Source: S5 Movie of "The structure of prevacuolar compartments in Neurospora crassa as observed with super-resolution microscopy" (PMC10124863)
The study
The author images prevacuolar compartments (PVCs), organelles of about 1-3 µm thought to be equivalent to late endosomes, in living hyphae of the filamentous fungus Neurospora crassa, to learn their three-dimensional structure, how they change over time, and their relation to the motor protein dynein and to microtubules.

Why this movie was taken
It follows PVCs and dynein together in a living, growing hypha. Green is VMA-1-GFP, subunit A of the vacuolar ATPase, which marks PVCs; red is DIC-mCherry, the dynein intermediate chain. No drug treatment is mentioned. It was filmed on a spinning-disk confocal microscope with a 63x objective, over about 5 min. There is one merged two-colour panel, with a hypha that forks into two branches toward the right. No clock or scale bar is visible in the first and last frames; the frame interval is not stated. The colour assignment comes from the legend of the figure that uses frames of this movie.

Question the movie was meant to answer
Where is dynein in the hypha and relative to the PVCs, and how do both behave over time as the hypha grows?

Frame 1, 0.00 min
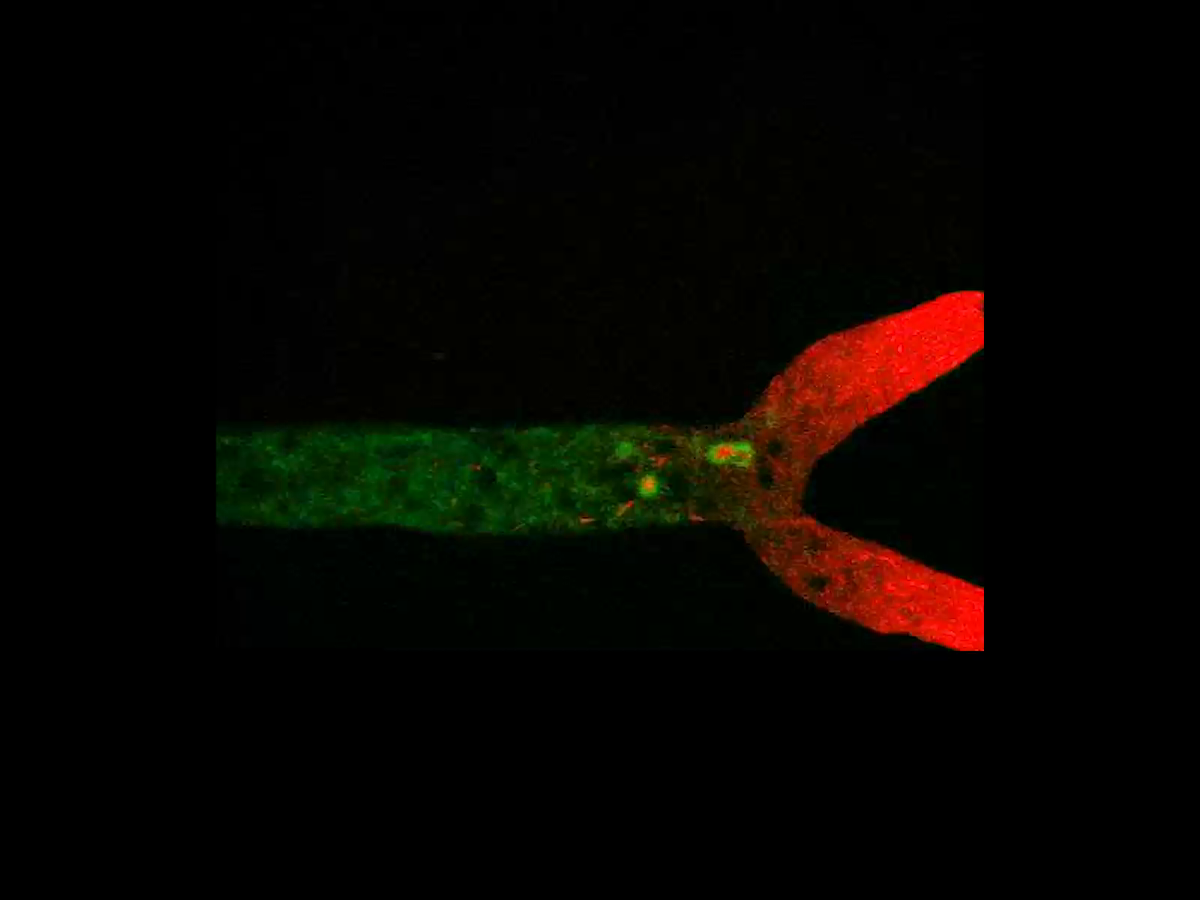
The hypha is a tip-growing tube that has forked into two branches, whose tips probably lie just beyond the field. Fungal hyphae must ship material to the tips and bring endocytic cargo back, and the dynein motor does the backward part by walking toward microtubule minus ends; in other filamentous fungi, kinesin-1 carries dynein forward to plus ends, which mostly point tipward. VMA-1 belongs to the catalytic part of the V-ATPase, the proton pump that acidifies late endosomes and vacuoles, so it marks PVCs. The movie asks whether dynein meets these organelles and how both behave during growth.

At the start, the hypha is strongly polarized. DIC-mCherry fills both branches, rising toward their far ends, and thins out through the fork into the trunk, where it appears as short, mostly lengthwise streaks, probably dynein on microtubules. VMA-1 instead predominates in the trunk, mostly as a diffuse or finely textured pool. Two bright PVCs sit just behind the fork, one roundish and one elongated, each with VMA-1 surrounding a dynein-rich centre; this single view cannot tell whether dynein is inside or on the surface. A fainter VMA-1 body lies nearby. Round areas lacking both markers, near the fork, are probably nuclei or other organelles that exclude them.

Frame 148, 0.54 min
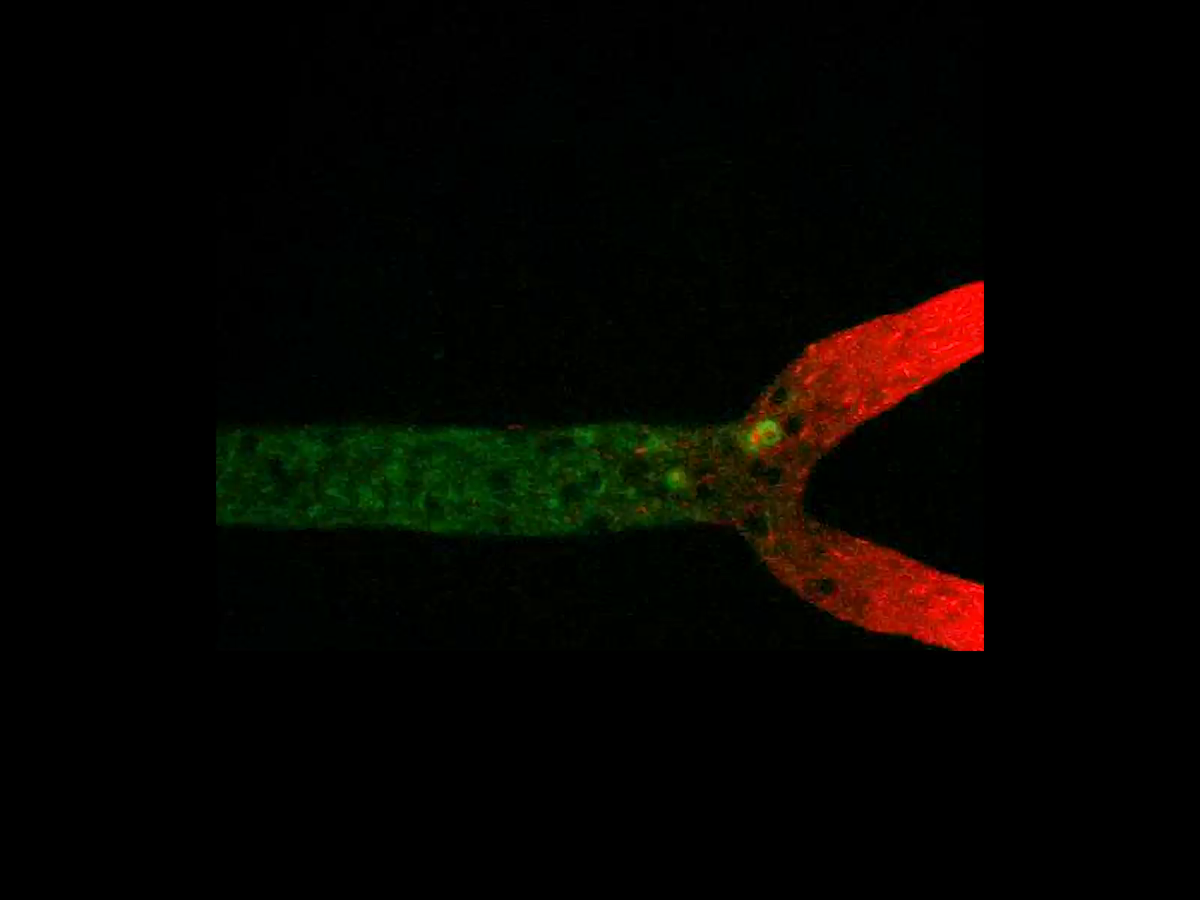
The hypha is carrying its PVCs tipward. The bright elongated PVC advances fairly steadily from just behind the fork to the base of one branch, and the rounder one follows by about a quarter of the trunk's width. Round marker-free bodies around the fork shift forward too, and some enter that same branch. This shared drift suggests bulk cytoplasmic flow or common transport with growth, rather than dynein pulling individual PVCs, which would probably move them backward.

The elongated PVC now looks more like two joined compartments: two dynein-rich centres are visible early, then the leading lobe resolves into a VMA-1 ring around a small dynein spot, with the second lobe tucked behind. Rotation could explain this; fusion is not shown. The rounder PVC loses much of its early brightness, perhaps by leaving focus.

Dynein streaks themselves travel, mostly tipward, and one runs along the trunk's edge toward the fork about three times faster than the PVCs. In this fungus, EB1 comets on growing microtubule plus ends also run mainly tipward, about four times faster than the hypha elongates (PMC3741187), so the streaks may be dynein riding plus ends. The tipward gradient keeps its direction, but DIC-mCherry dims by about a fifth at the fork and branch bases, through flow of dynein-poor trunk cytoplasm, bleaching or both.

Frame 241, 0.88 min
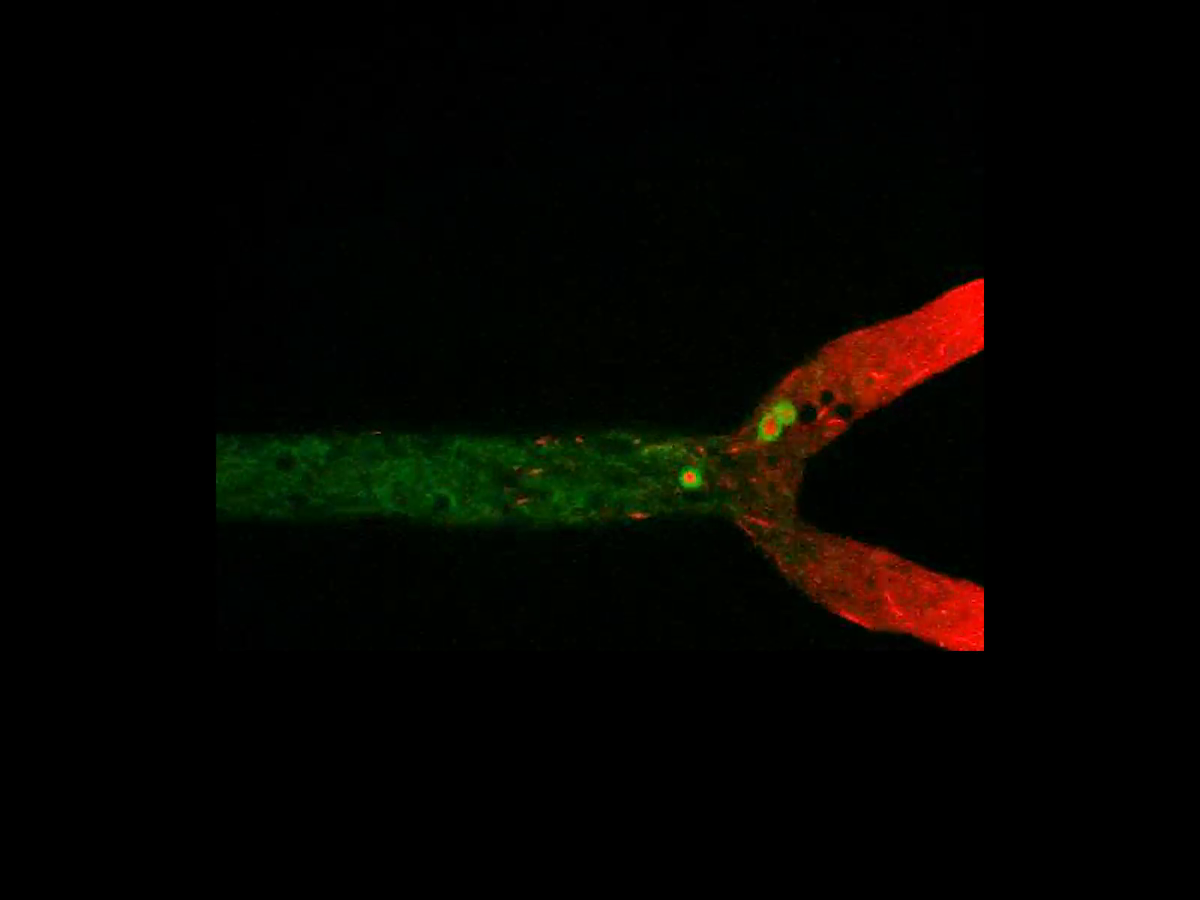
The PVCs keep drifting slowly tipward: the paired PVC edges into its branch, the rounder PVC advances a similar small distance behind it, and the marker-free bodies ahead of the pair move along with it. This common pace still favours bulk flow or shared transport.

The rounder PVC regains brightness within one frame, too abruptly for new assembly, supporting loss of focus as the reason it faded. It then stays a VMA-1 ring around a compact DIC-mCherry core. VMA-1 sits on the cytosolic face of the membrane, so the persistent core suggests red signal inside the compartment. It could be dynein taken in, or acid-stable mCherry accumulating from degraded fusion protein.

The pair remains two touching lobes: the trailing one shows a large core, while the leading ring loses its central dynein spot and fills with VMA-1, probably as the plane cuts nearer its surface. No fusion occurs. Dynein streaks become clearer in the trunk and along the hyphal edges, probably motors on microtubules, though the focal shift may contribute.

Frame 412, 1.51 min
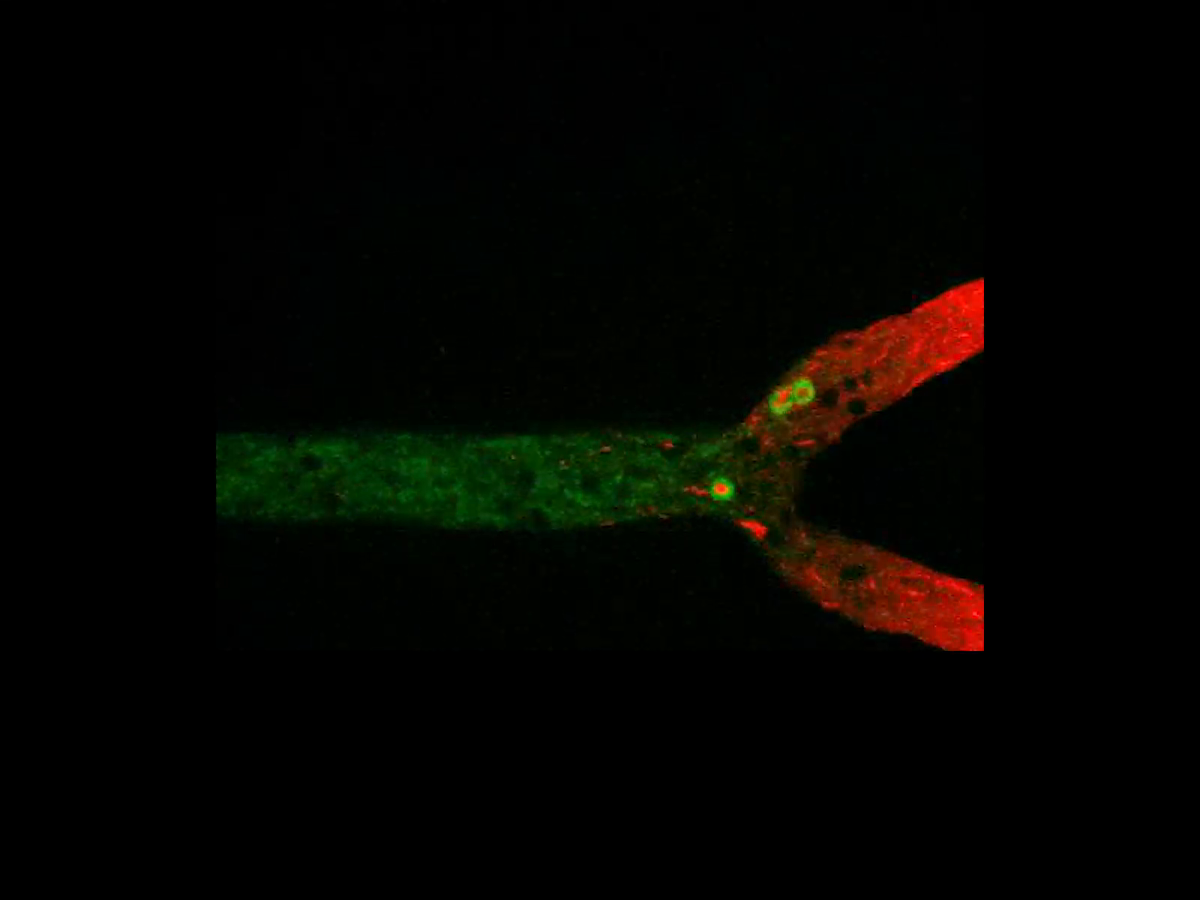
The hypha's contents keep moving tipward, and the PVCs still travel at nearly one pace. The rounder PVC, still in the trunk, reaches the fork after advancing about a third of the trunk's width, only slightly farther than the pair in its branch. A marker-free body far back in the trunk also advances, and those ahead of the pair keep about its pace. Shared drift in trunk and branch fits bulk flow, although motor transport of individual organelles is not excluded.

The paired PVCs stay touching without fusing. The leading one again shows a VMA-1 ring around a DIC-mCherry centre, supporting the earlier view that its core had only left the plane. The rounder PVC keeps its core throughout.

Dynein moves faster than the organelles. Its streaks again run mostly tipward, and a long one slides along the trunk's edge past the rounder PVC into the base of the other branch. There it compacts into an intense wedge that lasts to the end of the interval, perhaps dynein gathering on bundled or buckled microtubules. A short streak trails the rounder PVC at the end, too briefly to show attachment.

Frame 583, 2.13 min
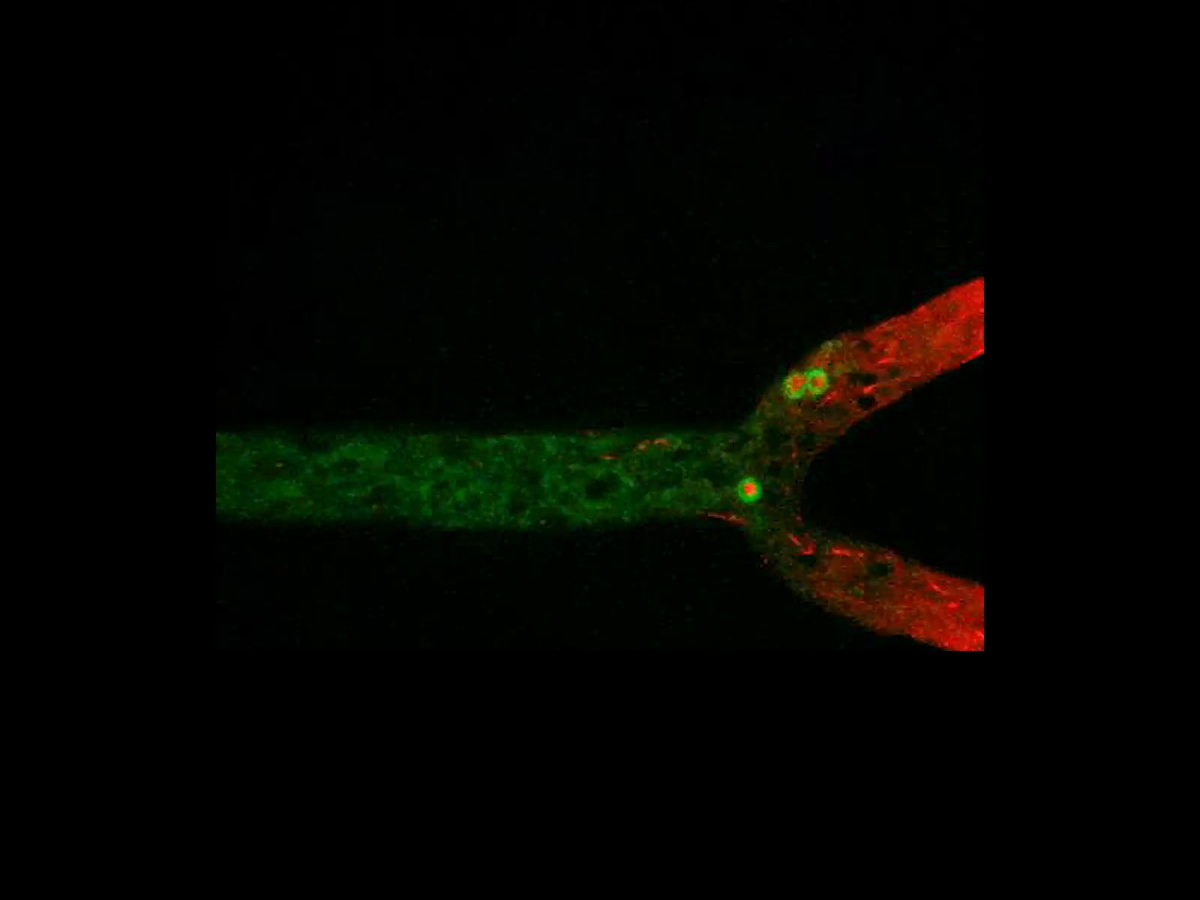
The hypha's cytoplasm is advancing through the fork into both branches, carrying the PVCs with it. VMA-1's diffuse pool spreads to the outer side of the branch holding the paired PVCs, where DIC-mCherry had predominated, although a focus change may contribute. The rounder PVC now covers about a third more distance than the pair, but slows within the fork over the last few frames. In the other branch, a marker-free body travels about as far as the rounder PVC, so flow is probably faster there.

Dynein's intense wedge opens almost at once into long, diverging streaks, then gives way to shorter, scattered ones. This favours a temporary gathering on splaying or bending microtubules over a stable deposit. Most streaks run tipward, but one leaves the rear of the rounder PVC and runs back along the trunk by about four fifths of its width in some 16 seconds, while the PVC continues forward. Whether this is dynein walking backward or riding a microtubule that grows backward cannot be told, but it does not pull the PVC with it. Both paired PVCs keep their dynein-rich centres and remain unfused.

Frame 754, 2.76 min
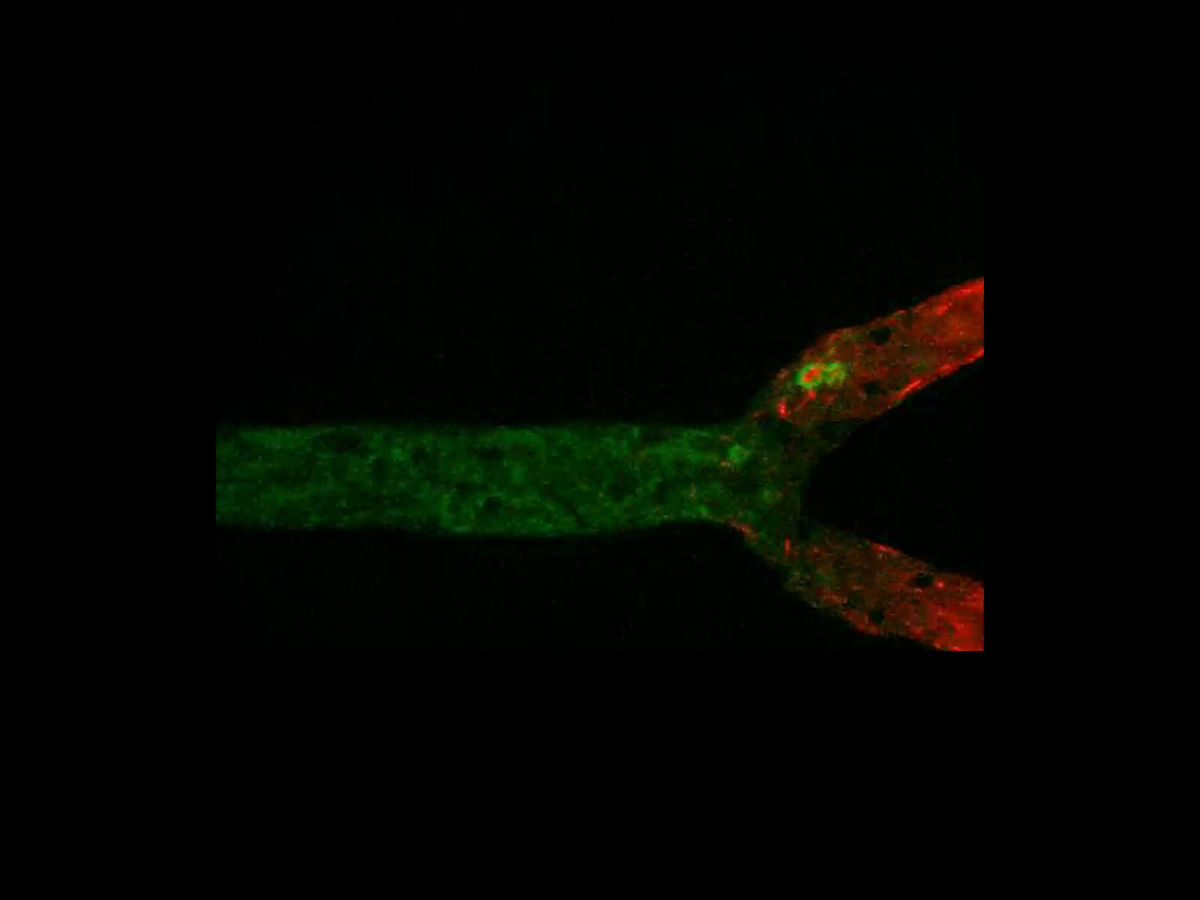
The rounder PVC probably leaves the optical section as it creeps through the fork. Its DIC-mCherry core shrinks first, then it becomes a small disc of VMA-1, then it nearly vanishes. A section sliding from a sphere's middle to its cap would give this order, which supports red signal inside the compartment rather than dynein coating it. Loss of the organelle is less likely: the leading paired PVC likewise changes from ring-with-core to a faint VMA-1 patch while its partner keeps its core. The two still touch without fusing.

Before fading, the rounder PVC moves only about as fast as the pair, so its earlier lead has ended. A small VMA-1 body without a clear core appears near the fork, probably entering focus.

Dynein forms longer streaks along the inner edge of the pair's branch and others across its base, probably on microtubules near the cortex. VMA-1 recedes from that branch's outer side, so the spread I described was not sustained and may have reflected focus.

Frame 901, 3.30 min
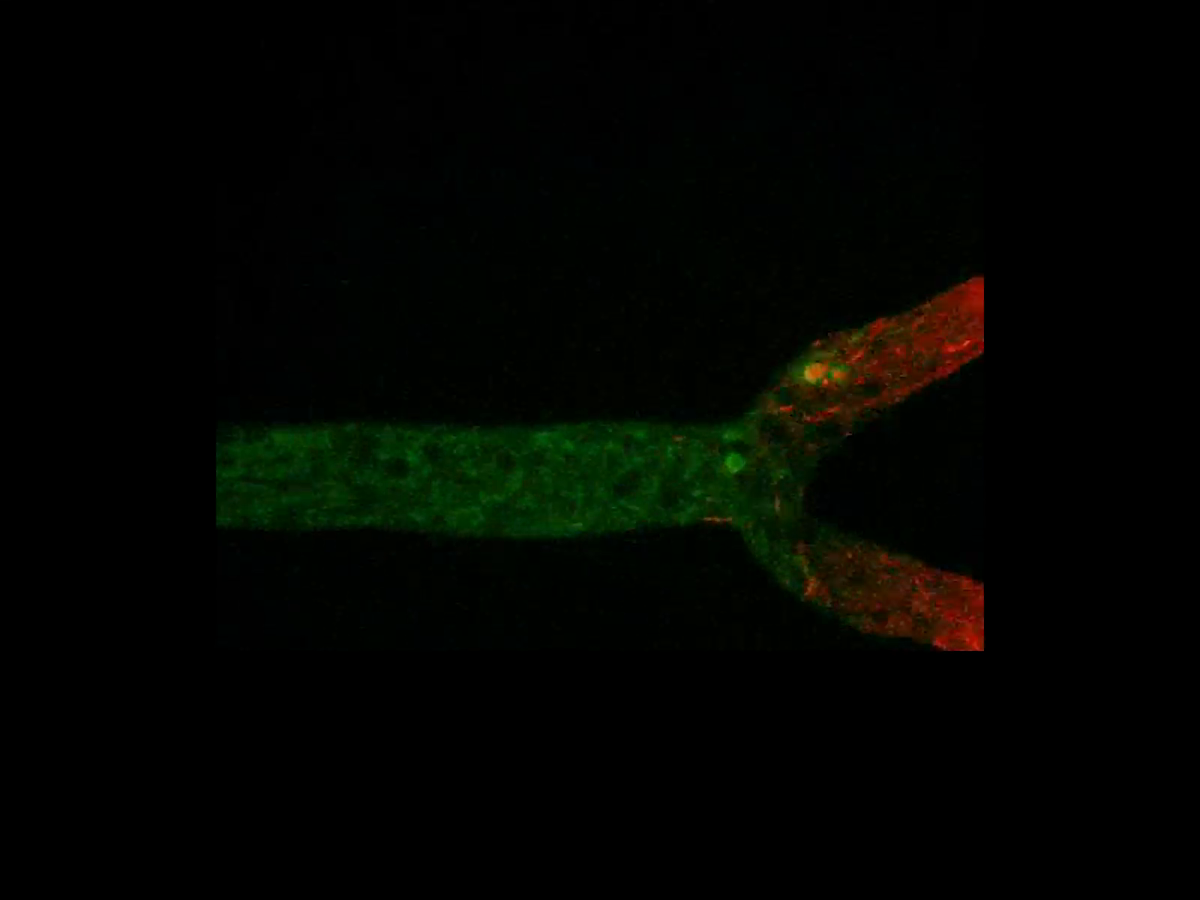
The hypha's tipward transport has nearly stalled around the fork. The paired PVCs, the marker-free bodies ahead of them and those in the other branch barely move while they remain visible, and a small PVC at the fork creeps forward and then slightly back; cytoplasm farther back in the trunk advances by only about a tenth of its width. Stopping together fits a loss of bulk flow better than separate motors halting; why flow stopped cannot be seen.

The small VMA-1 body noted earlier brightens into a ring with a dim centre, then looks like a filled disc. It never shows a clear DIC-mCherry core, so PVCs probably differ in how much red signal they hold. The leading paired PVC abruptly regains its core at the end, again probably through focus, and the two remain unfused.

Dynein keeps moving despite the stall. One streak runs tipward along the trunk's edge by more than half the trunk's width in about nine seconds, and one at the other branch's base lengthens, persists, then breaks up, so streak movement does not depend on flow. Streaks beside the paired PVCs come and go without moving them. DIC-mCherry still dims in both branches by roughly 15 to 25 percent with little flow to dilute it, which points to bleaching.

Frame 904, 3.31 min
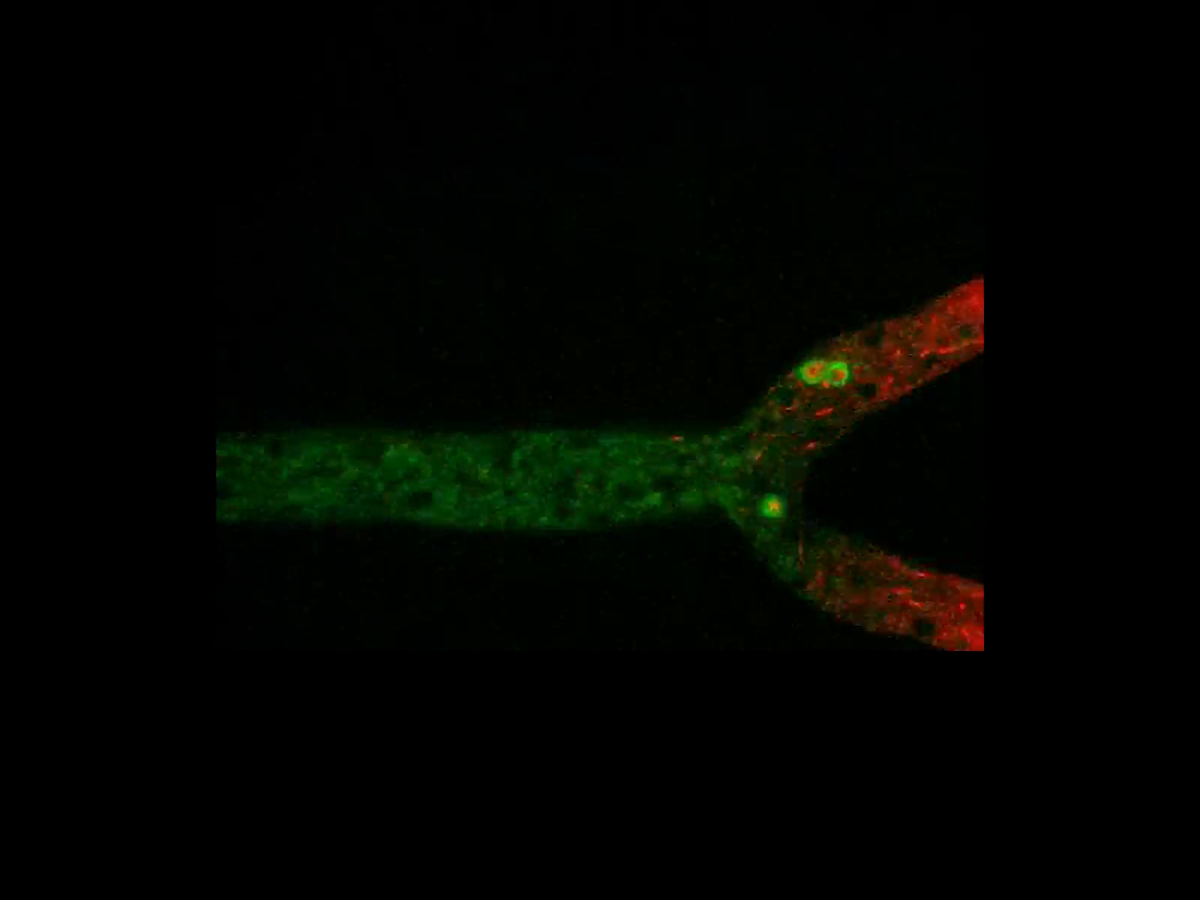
The hypha itself probably changes little in this single-frame step; a different depth of the same cytoplasm has come into view. The paired PVCs stay in place while both sharpen into VMA-1 rings around DIC-mCherry, the small VMA-1 body at the fork vanishes, the marker-free bodies change, and the trunk's outline narrows. So many changes at once point to a focus shift rather than sudden transport or fusion.

A PVC with a DIC-mCherry core appears in the fork toward the other branch. It is probably the rounder PVC, which would confirm that it left focus rather than being lost. The small coreless body is a less likely source, since it would have had to jump while the pair stood still.

In the trailing paired PVC, DIC-mCherry now lies inside the VMA-1 ring around a darker centre, so the red signal probably lines or partly fills the compartment. The rearranged dynein streaks cannot be read as motor movement across this shift.

